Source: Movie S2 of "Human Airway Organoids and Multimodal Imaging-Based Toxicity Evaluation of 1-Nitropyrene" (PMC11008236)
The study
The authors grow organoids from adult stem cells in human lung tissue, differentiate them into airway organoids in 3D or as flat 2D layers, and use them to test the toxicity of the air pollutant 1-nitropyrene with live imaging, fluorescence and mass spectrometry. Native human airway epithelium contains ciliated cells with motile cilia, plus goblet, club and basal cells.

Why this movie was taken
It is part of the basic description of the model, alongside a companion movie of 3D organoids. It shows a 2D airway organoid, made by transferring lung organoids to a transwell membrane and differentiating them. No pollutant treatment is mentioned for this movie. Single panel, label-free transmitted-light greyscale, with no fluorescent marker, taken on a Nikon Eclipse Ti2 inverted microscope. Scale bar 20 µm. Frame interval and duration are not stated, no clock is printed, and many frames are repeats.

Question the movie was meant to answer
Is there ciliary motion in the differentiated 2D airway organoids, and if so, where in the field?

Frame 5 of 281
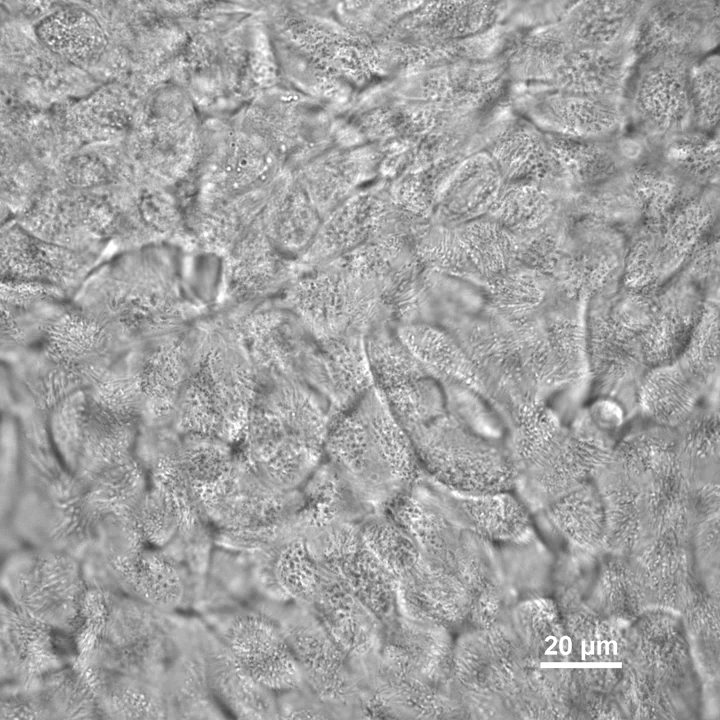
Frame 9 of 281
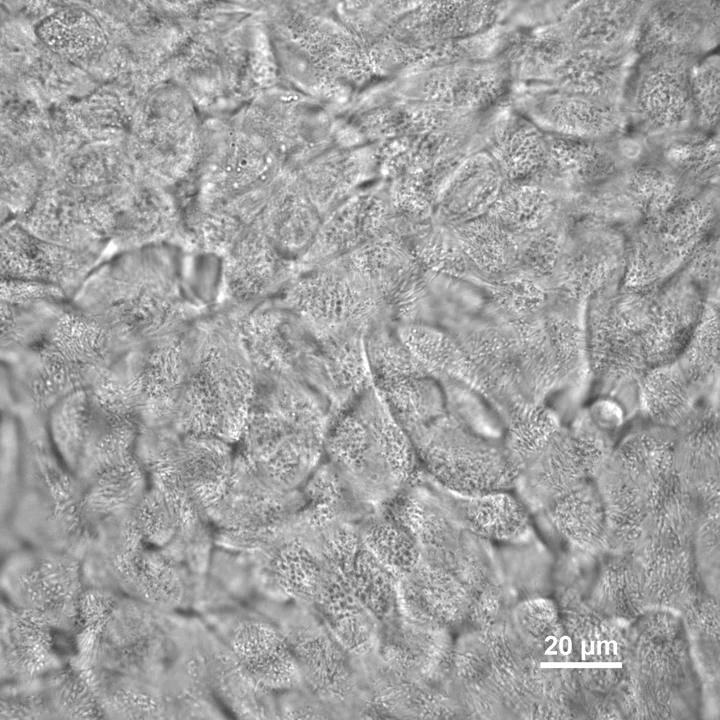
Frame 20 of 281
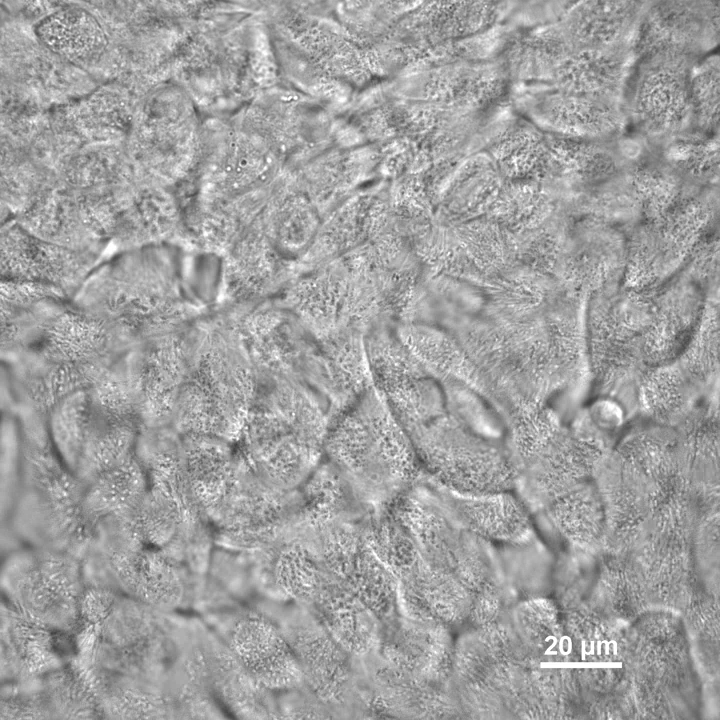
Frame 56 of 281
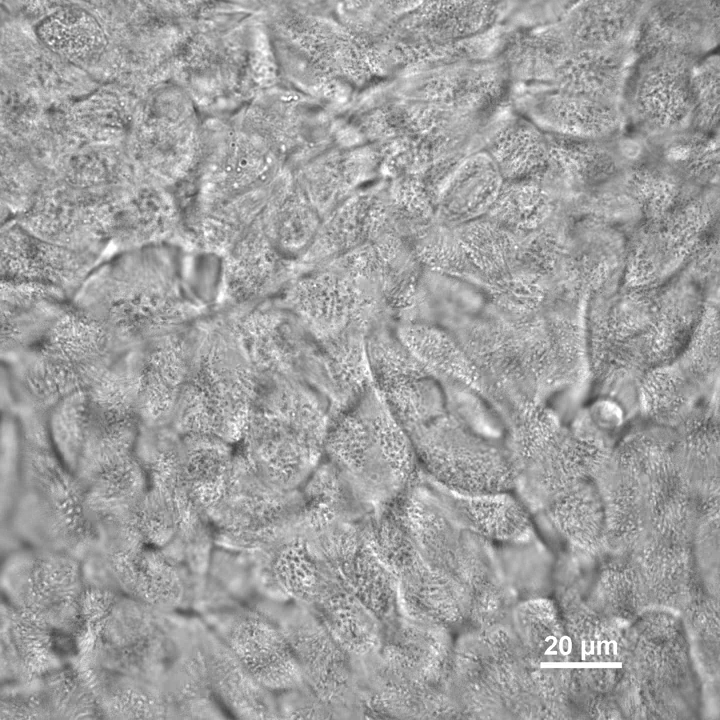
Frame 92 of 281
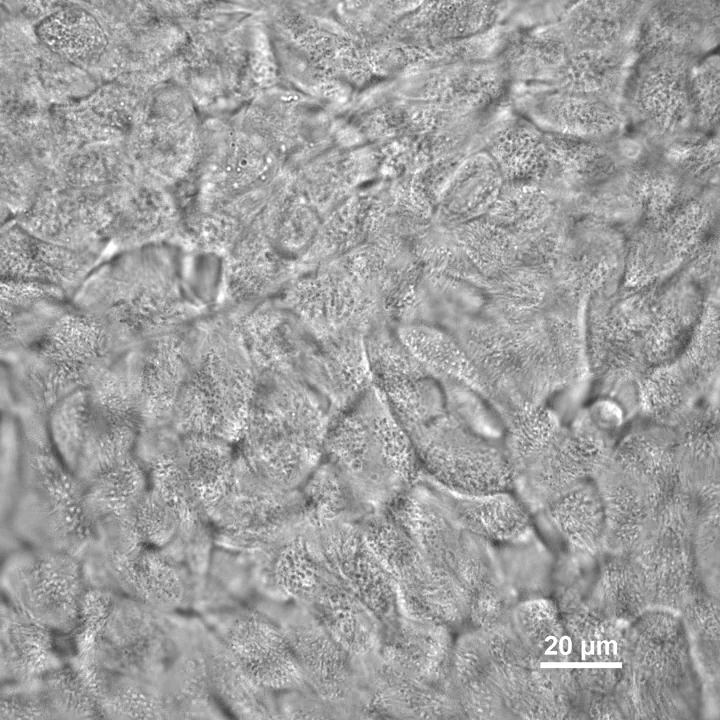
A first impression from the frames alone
Neighbouring ciliated cells repeat at different, cell-specific intervals that hold through the movie. Seen: the ring above the bulge returns about every five distinct views, the grains below it about every four, and the stippled neighbour's texture about every three. Ring times near frames 5, 14, 23, 32, 41 and 50, then 97, 106 and 115, then 192, 201 and 210 keep nearly the same spacing early and late. Repeated footage or a global focus or lamp oscillation cannot give several intervals in one frame. Inference: each cell sets its own beat rate and holds it, so this sheet is a mosaic of oscillators without sheet-wide locking. Sampling may fold the true beats. If the rates lie between half and one times the sampling rate, the order reverses: 1/5, 1/4 and 1/3 would become 4/5, 3/4 and 2/3 of it, so the cell that looks slowest would be fastest and the spread would be smaller. A single beat-frequency average would hide this mosaic in a toxicity assay.

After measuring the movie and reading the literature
Neighbouring ciliated cells beat at different steady rates
In one flat sheet of lab-grown human airway cells, patches of beating cilia about one cell wide each repeat at their own nearly steady apparent rate, and touching patches mostly differ; this is real, but much the same is already described in other ciliated tissues, including human bronchial cultures.

What could not be tested comes first: the camera rate is unstated, so no rate in hertz, no ranking of cells and no true spread can be given; my attempt to resolve folding from slow drift failed. Nothing marks cell borders.

Airway cilia clear mucus only if many cells push together, so it matters whether neighbours share a rhythm. The first reader saw three adjacent cells repeat about every five, four and three views. All three are confirmed. After removing repeated frames (281 to 156 views) they peak at 0.189, 0.240 and 0.336 cycles per view, 31, 10 and 18 times background; shuffling never exceeded 4.7. Their peaks are nearly as narrow as a pure tone. They are steady rather than exact: the ring slowed 7%, and 7 of 18 grain subpatches showed another rate.

My patches were first drawn by frequency, which is partly circular, so I repeated the test on a regular grid. There, 651 of 1132 sites were active and 529 of these kept their rate between halves (10% expected by chance); 122 did not. The share of site pairs with equal rates fell from 55% at 4-5 µm to 24% at 9-12 µm and 6-9% beyond 22 µm. Sharing thus reaches about one cell's width, with a slight excess to 22 µm that leaves room for small groups or weak coupling. Looped footage, lamp or focus swings and noise do not explain this, although slow drift contaminates the lowest bins.

So the interpretation is partly supported. No sheet-wide locking follows for this one sheet. 'Each cell sets its own rate' is an inference from patch size; the cause is untested, as is the warning about averaging in toxicity assays.

The one companion movie, a 3D organoid, also shows several lasting rates, in a narrower band. With one example each and different viewing angles, that contrast is only a lead.

The source paper, in the text passages, Figures 1, 2 and 5 and supplement I read, says only that beating is discernible. Elsewhere this is known: zebrafish epithelia have stable, cell-matched frequency patches without global synchrony; in human bronchial cultures cilia on one cell share a frequency, and such cultures are said not to beat uniformly. One organoid paper says cilia beat synchronously, which this sheet does not show. What remains new is a measurement in this model, from one movie: real, well supported and expected.

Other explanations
1. Repeated or looped footage (1%). For: the ring's 9-frame spacing equals the 9:5 repeat cycle. Against: rates persist after de-duplication, several coexist, no non-adjacent views match.
2. Global lamp or focus oscillation (under 1% for the mosaic). For: outside the 3D organoid, 22 of 286 control sites passed threshold, at the low band edge (about 0.10), so slow drift does leak into the lowest bins, also in 2D, where the 5th percentile is 0.1016. Against: it gives one low rate, not several; the three cells are far above it.
3. Harmonics, one shared beat seen as f or 2f (2% as a general account). For: ring 0.189 and 0.373. Against: the three cells are not f/2f pairs even when folded; 11.5% of touching pairs fit.
4. Sampling folds a modest true spread into an apparently large one (about 50%; compatible with the main account). The apparent band nearly fills the range to Nyquist. Drift-sign test: unfolded, folded and constant models fit equally.
5. Small groups of cells sharing a rate, rather than single cells (about 35%; compatible with a mosaic). For: sharing slightly above baseline to 22 µm. Against: most decay is within about 10 µm.
6. Noise or compression (under 1%). Against: 12 shuffled v 651 real sites above threshold.

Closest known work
Nearest: PMC9940908 (opened, passages), zebrafish nose and adult brain. Same: beat frequency 'heterogeneous ... but organized in frequency patches', stable over 10 min, a cell's frequency matches its patch, global synchronization ruled out, coherence lost by about 20-30 µm. Differs: zebrafish, known frame rate. It says this agrees with human airway data (Feriani 2017, not opened).
Nearest in tissue: PMC5799192 (opened, passages), human bronchial ALI cultures. Same: cilia beat 'at their own frequency'; 'cilia located on the same ciliated cell were found to beat at the same frequency'; CBF 18.3 +/- 3.2 Hz and a frequency map (in its supplement, not seen). Differs: not organoid-derived; no neighbour statistic in the passages read.
PMC6467870 (opened, passages), human airway cells in 2D ALI 'do not beat uniformly'.
PMC10394421 (opened, passages): per-pixel CBF maps in vitro; a method.
PMC8008965 (opened, passages), mouse trachea: per-cell CBF heat maps, some cells out of step with neighbours.
PMC11714201 (opened, passages), airway organoids: says cilia 'beat synchronously'.
PMC8647008 (opened, passages), airway organoids: 'regular CBF'.
PMC13672628 (opened, passages): field-level measures.
Left as new: only the per-patch measurement in this stem-cell-derived 2D model, n=1 movie.

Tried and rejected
The bright oval near (480,410) as the bulge: the ring and grains sit around the arch near (140,280) instead. Drift sign to reveal folding: no discrimination. Smooth arch as a static control: it carried weak lag-4 recurrence, probably haze from the grain cell. Frequency-defined patches as sole evidence: partly circular, so repeated on a regular grid, which kept the mosaic but lowered stability from 92% to 81%. Outside-organoid control: 22 of 286 sites passed, all but a few near the low band edge.

